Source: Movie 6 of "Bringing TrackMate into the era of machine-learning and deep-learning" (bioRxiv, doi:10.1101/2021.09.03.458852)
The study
The authors present a new version of TrackMate, a Fiji plugin for tracking objects in microscopy images. It adds machine-learning and deep-learning detectors, can import label images made by other software, and stores object outlines. They try it on many kinds of recordings.

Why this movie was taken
It is an example of label-free tracking. Mouse hematopoietic stem cells in a hydrogel microwell were filmed in brightfield (a dataset from the Cell Tracking Challenge website); no fluorescent marker is used. Four panels: top left, raw brightfield; top right, cellpose label images (colours appear to separate individual objects); bottom left, TrackMate objects, coloured by distance travelled (red longest, blue shortest); bottom right, tracks only, coloured by track ID. Colours in the last three panels are computed, not stains. Scale bar 250 µm. The printed clock runs from 00:00 to 16:10 over 195 frames; its unit is not printed, but it fits hours:minutes with 5 min between frames.

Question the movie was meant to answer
How do the individual cells behave over time in the microwell, and how well do the segmentation and tracks follow them?

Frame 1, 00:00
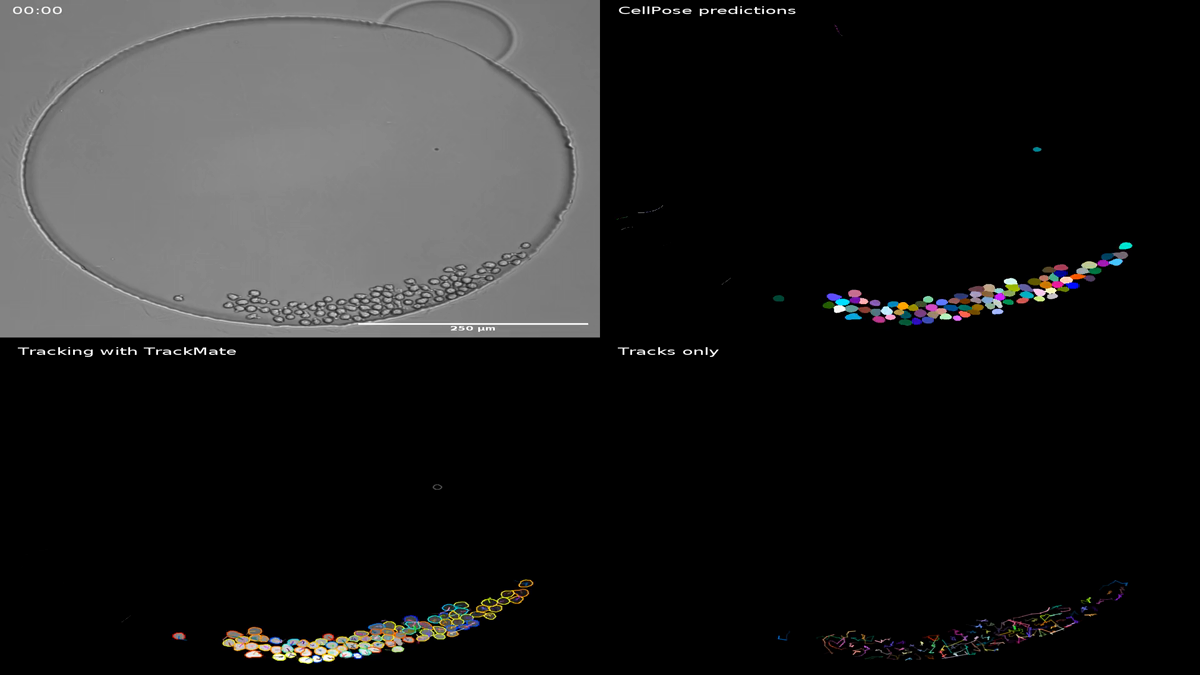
Mouse hematopoietic stem cells can self-renew and also give rise to all blood lineages. In the marrow, niche cells supply their signals. Here the soft hydrogel microwell, roughly 600 µm across, supplies only a floor and a wall, with medium above. Blood progenitors generally adhere weakly and crawl in an amoeboid fashion. In other microwell cultures, fresh single stem cells took about 45 hours to their first division, with progenitors quicker and later cycles shorter (PMC5548907). Divisions within 16 hours would therefore suggest a population already cycling.

At the start, the well holds roughly 80 to 90 bright-edged cells about 10–13 µm wide, mostly rounded, some with a short tail. They pack into a crescent a few cells deep along one stretch of wall, leaving most of the floor empty. They probably settled there by gravity or flow, or are the progeny of earlier divisions that stayed together; one frame cannot distinguish these. One cell lies apart along the wall. The display flattens a round well, so distances toward the open floor look too short.

Cellpose separates most touching neighbours, but it also labels a small dark speck in the open floor, probably debris, and slivers of well edge. The short tracks and distance colours, already drawn at time zero, cannot yet be read as past movement.

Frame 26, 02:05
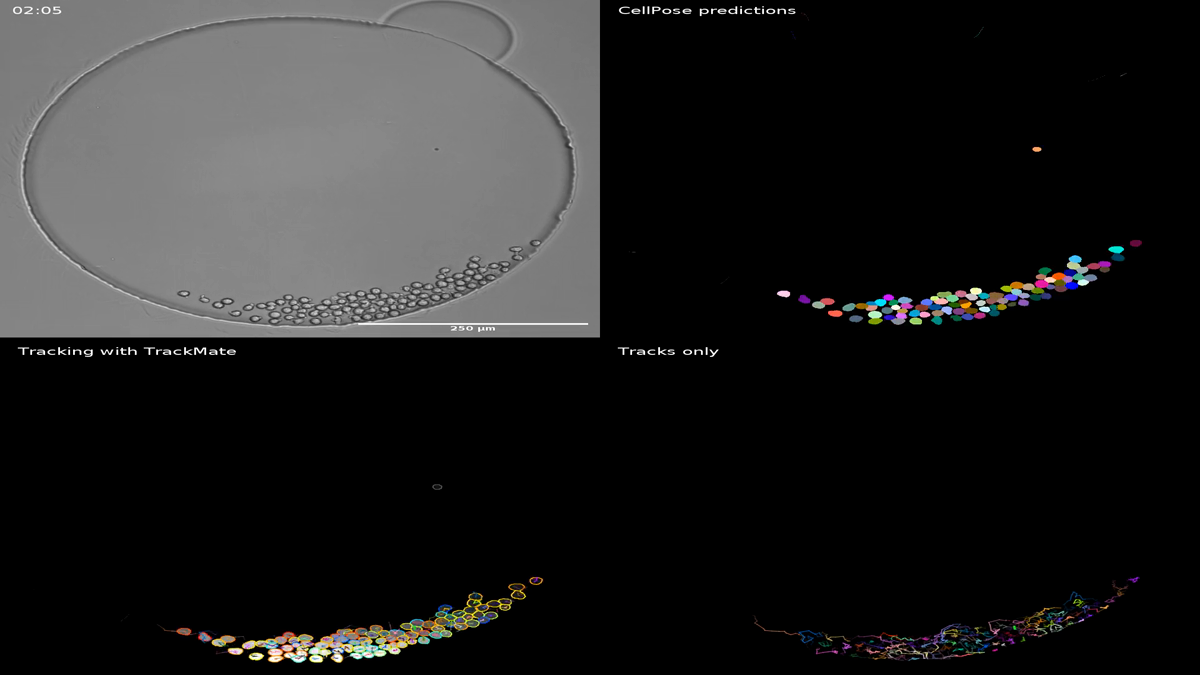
The cells are crawling actively and multiplying but mostly stay together, so the crescent reshuffles without dispersing. The isolated cell of the first frame stays apart for over an hour. It drifts to the wall and back onto the floor, while the crescent's end spreads toward it; they meet at about 01:15–01:25. A different neighbour then moves to the front, and by 02:05 it leads the group by about 25 µm.

A typical cell shifts about 3 µm in five minutes, near 0.6 µm per minute, with faster ones above 1. Many carry a short tail-like process that swings round as they turn. That fits amoeboid crawling: cultured human CD34-positive progenitors form an actin-rich front and a rear uropod carrying adhesion molecules (PMC2794375). Weak adhesion to neighbours, or simply the wall and a sloping floor, probably keeps most cells here.

The population is already growing. By 02:05 one large, round cell in the crowd has been replaced by two small cells in contact, as expected of mitosis, and the count has risen from about 82 to about 90.

The speck in the open floor has not moved, which supports debris. Cellpose recolours cells between frames, so identity rests on TrackMate's linking, least certain in the packed middle.

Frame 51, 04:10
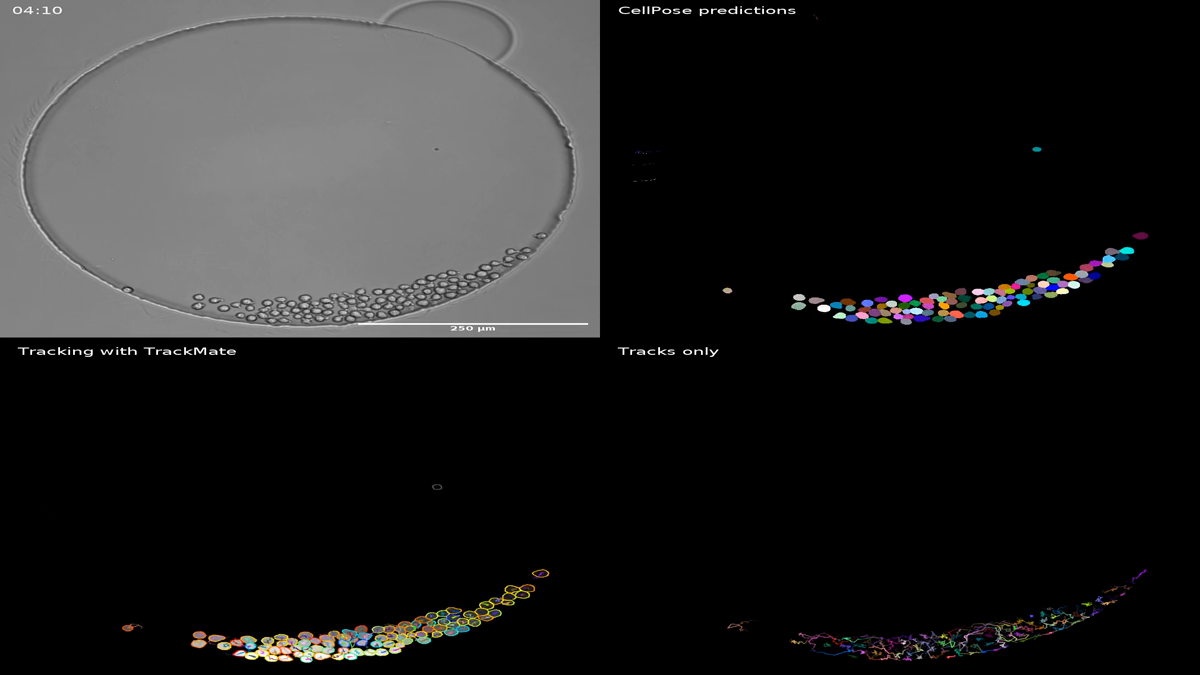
The crescent stays cohesive while one cell leaves it, so these cells can crawl free but mostly do not. The cell that took the lead climbs out over the open floor, covering about 55 µm in its first hour, near 1 µm per minute. At about 03:15 it turns back toward the wall and reaches it by 04:10, roughly 75 µm from its nearest neighbours. Because it changes direction while the others stay put, active crawling fits better than medium flow. Its tail swings round as it turns, as expected if front and rear are being reassigned.

At the opposite end, stragglers that stood off the wall are now drawn into a narrow file along it. Contact guidance by the wall, or a sloping floor, could explain this.

Division continues inside the crescent. At 02:15 a large round cell is replaced by two small ones, and at 03:10 another on the inner face shows a clear cleavage furrow before its daughters separate. The count stands at roughly 90 to 95.

TrackMate follows the lone cell continuously and keeps the motionless speck. It drops the large false object beyond the rim in some frames, such as 02:45, but keeps it at 03:05 and 04:05.

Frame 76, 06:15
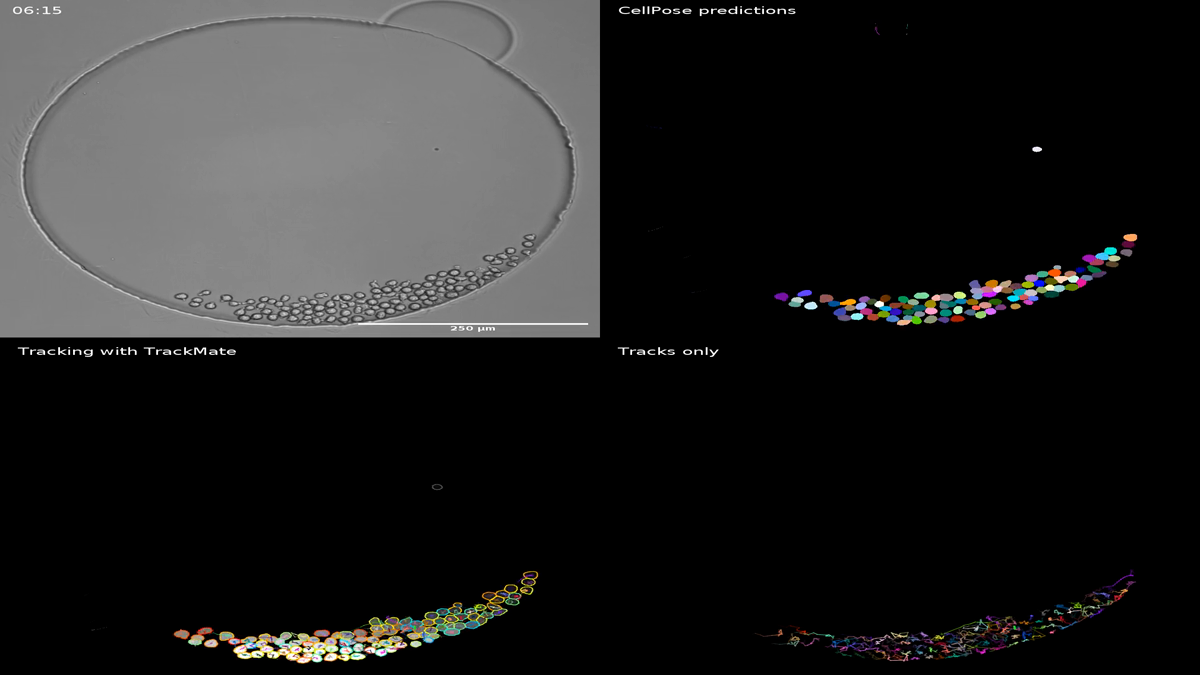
The wandering cell comes back, so leaving the cluster was a reversible excursion. It creeps along the wall toward its neighbours, unevenly, gaining 50–55 µm in two hours, slower than its outward trip. By 05:55–06:15 it stands within about a cell's width of the loose end. Weak adhesion, attraction to signals from the group or a sloping floor could each draw it back; one return may also be chance.

The neighbour it approaches divides. That cell swells and stays smoothly round from about 05:25, and between 05:50 and 05:55 is replaced by two small cells in contact. Rounding and then splitting within one five-minute step is what mitosis looks like without a label. Another cell beside the wall near the opposite end shows a furrow at 04:45. About 100 cells are now present, so proliferation is outrunning loss. Faint granular bodies on the crescent's inner face near the opposite end are probably remnants of dead cells.

At the opposite end, the tip cell lingers while others move up to it and close the gap by 06:15. These cells now stand slightly off the wall, which weakens contact guidance as the explanation for their file.

TrackMate apparently carries the returning cell through to near-contact.

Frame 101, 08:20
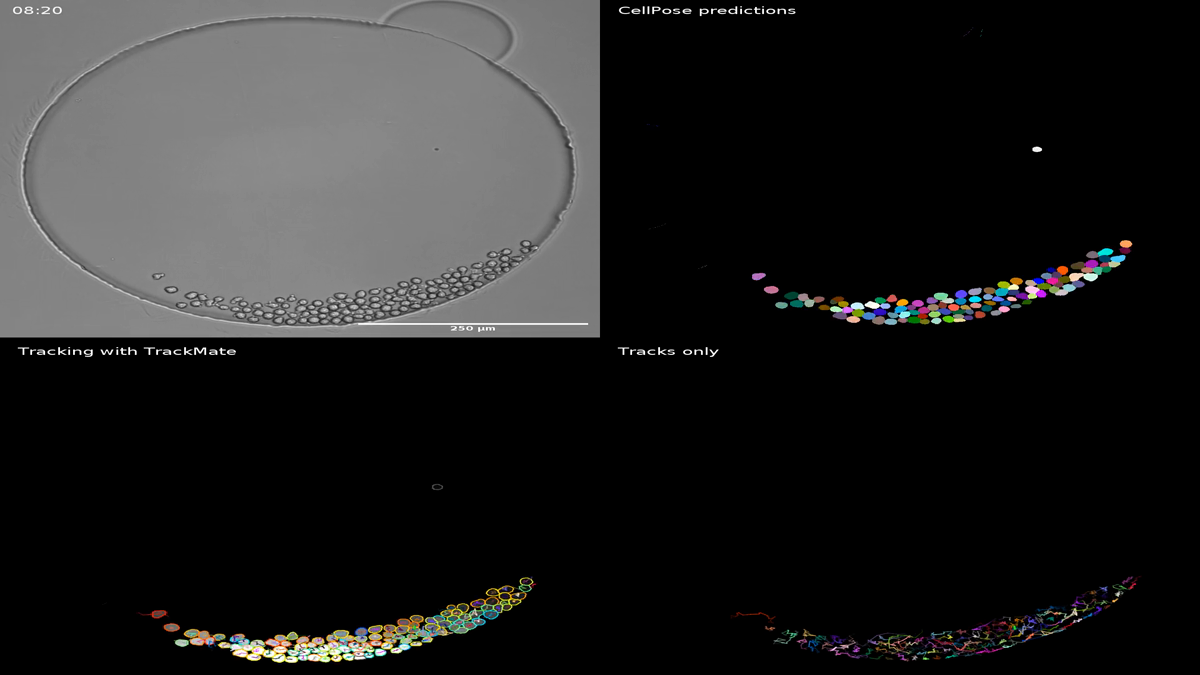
The crescent sheds a small group at one end and takes it back, so cohesion can loosen between groups as well as around single cells. The group forms at the end where the wanderer returned, and includes it. From about 06:35 six cells stand apart, and by 06:45 they are clustered behind a gap of roughly 20–25 µm, about two cells wide. After 07:15 cells move into the gap, leaving a loose chain by 08:00. Staying clustered while detached hints at weak cell–cell adhesion or local attraction, although wall and floor shape could still contribute.

A small, tailed cell of that group, not the earlier wanderer, then leads outward over open floor. It moves roughly 15 µm in the last 20 minutes, near 0.8 µm per minute. The returned wanderer follows second. The other end stays put, again favouring crawling over flow.

The crescent keeps gaining cells, to about 110, and large round cells in the crowd split into pairs at 06:50 and 07:30.

The TrackMate line extends ahead of the leading cell, so the display probably includes later positions.

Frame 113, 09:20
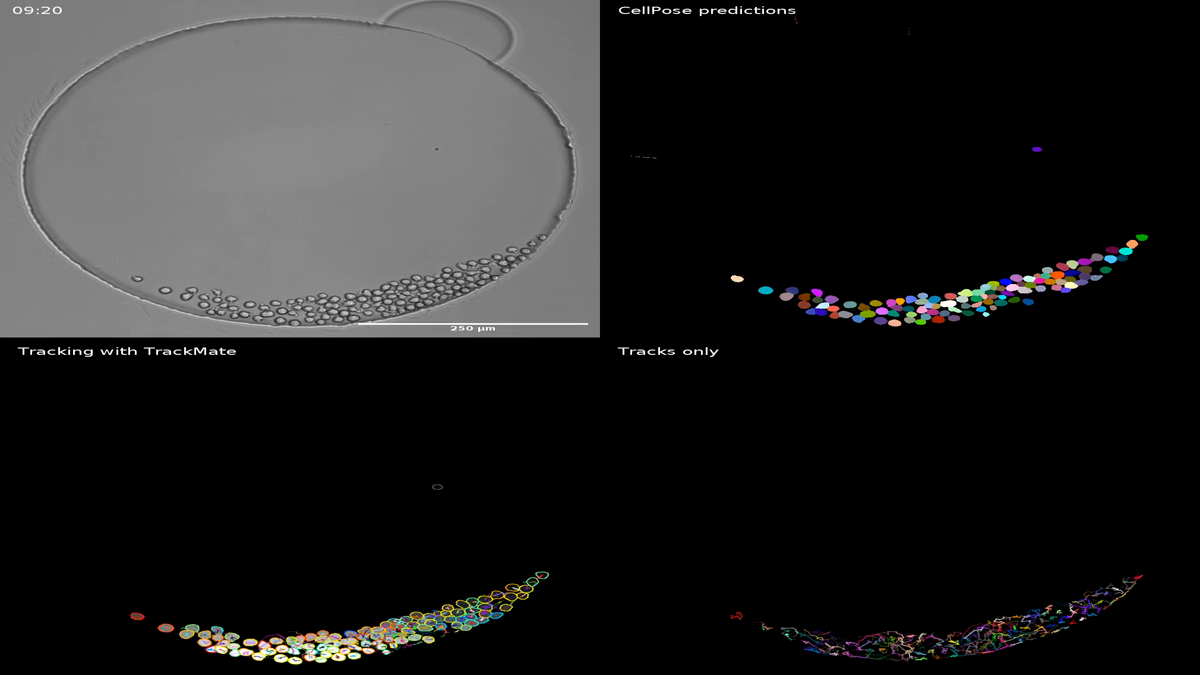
The crescent is stretching at both ends at once. Opposite directions again favour independent crawling over medium flow, while most cells remain in the group.

The lone cell that left makes its roughly 25 µm advance in the first 20 minutes, above 1 µm per minute, and then nearly stalls. Such run-and-pause movement is typical of amoeboid cells, probably because their protrusions and cortical actomyosin contractions lose and regain polarity. Having first headed out over the floor, it now travels roughly along the wall, small and tailed throughout.

The earlier wanderer, about 40 µm behind, barely moves. It has become large, smoothly round and tail-less, and stays so to 09:20. Loss of polarity with swelling is what cells do on entering mitosis, so it is probably preparing to divide. In the crowd, another large cell is probably replaced by two small ones at 09:15.

At the opposite end, the tip cell gains about 20 µm along the wall, and by 09:20 a short single file sits behind it. That modestly revives contact guidance or confinement by the wall as an explanation.

The lone cell stops close to where its TrackMate line already reached at 08:20, which confirms that lines include later positions.

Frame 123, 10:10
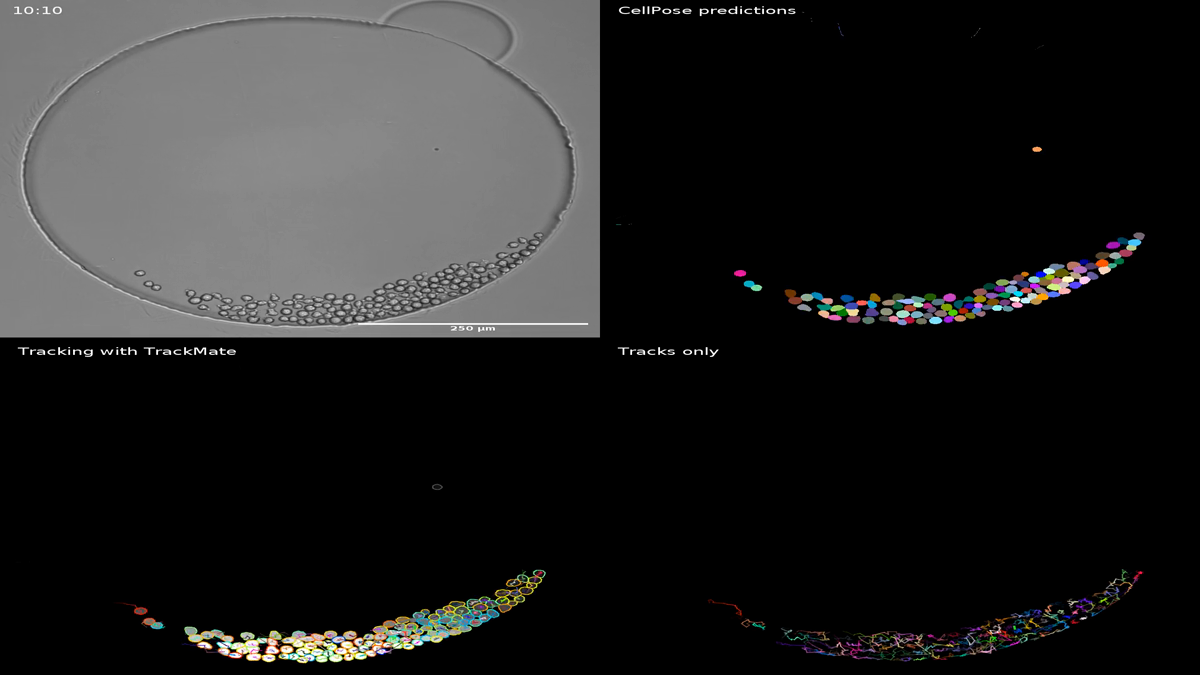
The earlier wanderer divides in the open, giving the clearest mitosis so far. It is a single large, round cell at 09:30; at 09:35 two cells of roughly half its area lie pressed together in its place, with no other cell near enough to have joined. The daughters stay in contact, slide round one another and by 10:10 lie side by side, having shifted toward the leading cell, mostly after 10:00. That opens a gap of roughly 35–40 µm to the crescent. A cell that had ventured out, returned and then rounded up to divide shows that motility and proliferation alternate in the same cell.

TrackMate hands one daughter the mother's track, with its long travel distance, and starts a short new track for the other, so a division is drawn as a continuation plus a birth. Cellpose separates the daughters in most frames but merges them at 09:55.

The outermost cell remains paused near where it stopped, changing shape and swinging its tail with little net advance.

At the opposite end, the tip cell stays put while cells behind it bunch up, so that end's single file was temporary, weakening the renewed case for contact guidance.

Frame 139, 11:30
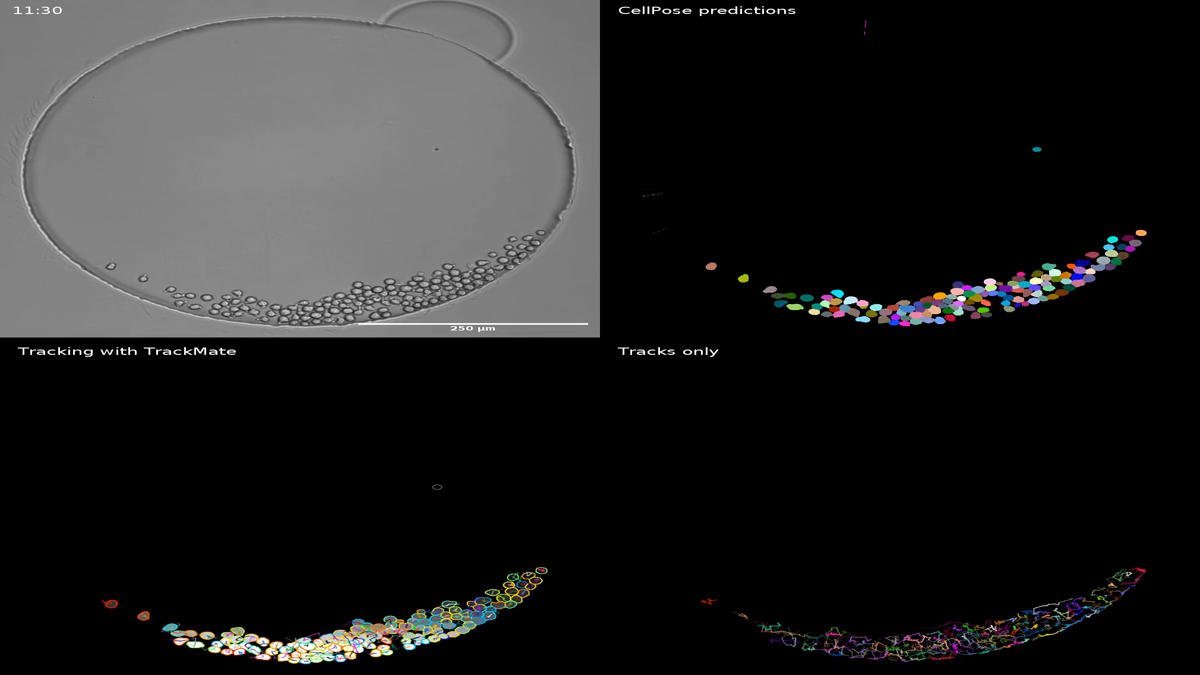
The sisters part and take different paths, so they now behave as independent cells. Around 10:25–10:35 they separate slightly but stay joined by a thin strand, either the last of the bridge left by cytokinesis or adhering tails. They come apart by about 11:00 and end roughly 35 µm apart. Both have regained tails. One drifts slightly outward, while the other moves back to the crescent, whose end also advances, closing the earlier gap. TrackMate's differing travel-distance colours persist, so the two identities were kept.

The wanderer ends its pause and runs about 35 µm outward by 10:35, near 1.4 µm per minute, then stalls again. This repeat supports run-and-pause amoeboid crawling, probably driven by intermittent polarity. The returning cell moves the opposite way, and the crescent's far tip barely shifts, again arguing against flow.

More cells divide. A round cell at the loose end splits at 10:40, and one near the opposite tip shows a furrow at 11:15 before its daughters part. About 125 cells are present.

TrackMate keeps large false objects beyond the rim at 10:15 and 10:35, so its rejection of these is unreliable.

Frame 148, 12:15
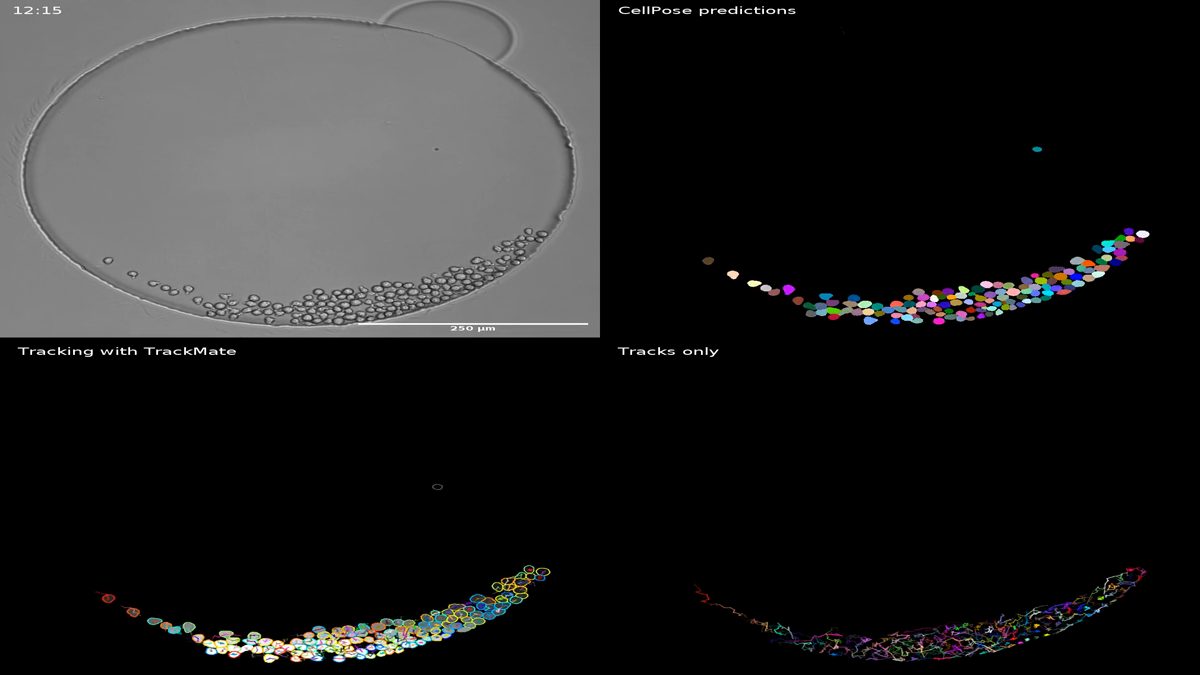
The looser end of the crescent is stringing out again. Three or so cells bunch just beyond the main group by about 11:50, then spread by 12:15 into a loose file between it and the wanderer. The foremost lies roughly 20–25 µm beyond the crescent's 11:30 edge. The sister that stayed out advances mainly after 11:50, by some 10 µm, while the wanderer shifts slightly outward and changes shape with little progress. This staggered timing fits independent amoeboid crawling. Following one another could reflect contact guidance, weak attraction or simply a shared lane of floor; the opposite tip barely moves.

The returned sister joins this crowd, so I can no longer identify it with confidence by shape alone. Within the crescent, a large cell on the inner face pinches across its middle at 11:45 and gives two small daughters. Roughly 130 cells are now present against 80–90 at the start, so the population has grown by about half in twelve hours. The same cells that crowd the crescent may therefore be supplying the explorers at its end.

At 11:50 Cellpose again labels a large false object beyond the rim, but no matching TrackMate object is evident.

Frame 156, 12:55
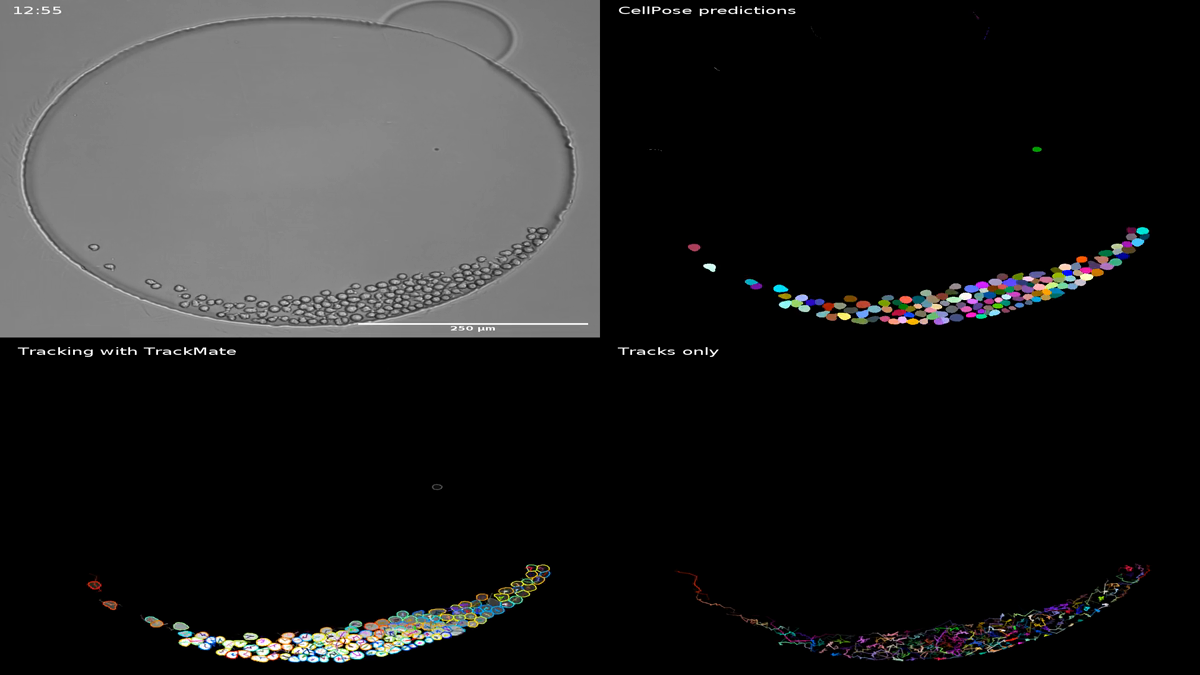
The front of the file is pulling away from the crescent. The wanderer and the sister that stayed out each advance about 25–30 µm, near 0.7 µm per minute, and remain roughly 40 µm apart. Keeping that spacing means they are not in contact, so adhesion is not towing the second cell. A shared floor contour, a diffusible cue or chance remain possible. Both follow the wall's curve without touching it, which fits a sloping floor at least as well as contact guidance.

Behind them a gap opens, then two cells touch. They closed up from separate positions in the 12:15 file, so their pairing is not a division. A true division happens just behind, in the loose front of the crescent: a large round cell turns dumb-bell shaped at 12:40 and leaves two small daughters. Another splits deeper in the crowd at 12:20. Thin strands join several cells here, running tail to tail or tail to body, so neighbours probably do adhere, if only by their rears.

The crescent's edge moves up over the rear of the file, while the opposite tip stays put and its cells thin into a narrower column. TrackMate's line for the wanderer agrees with where it went.

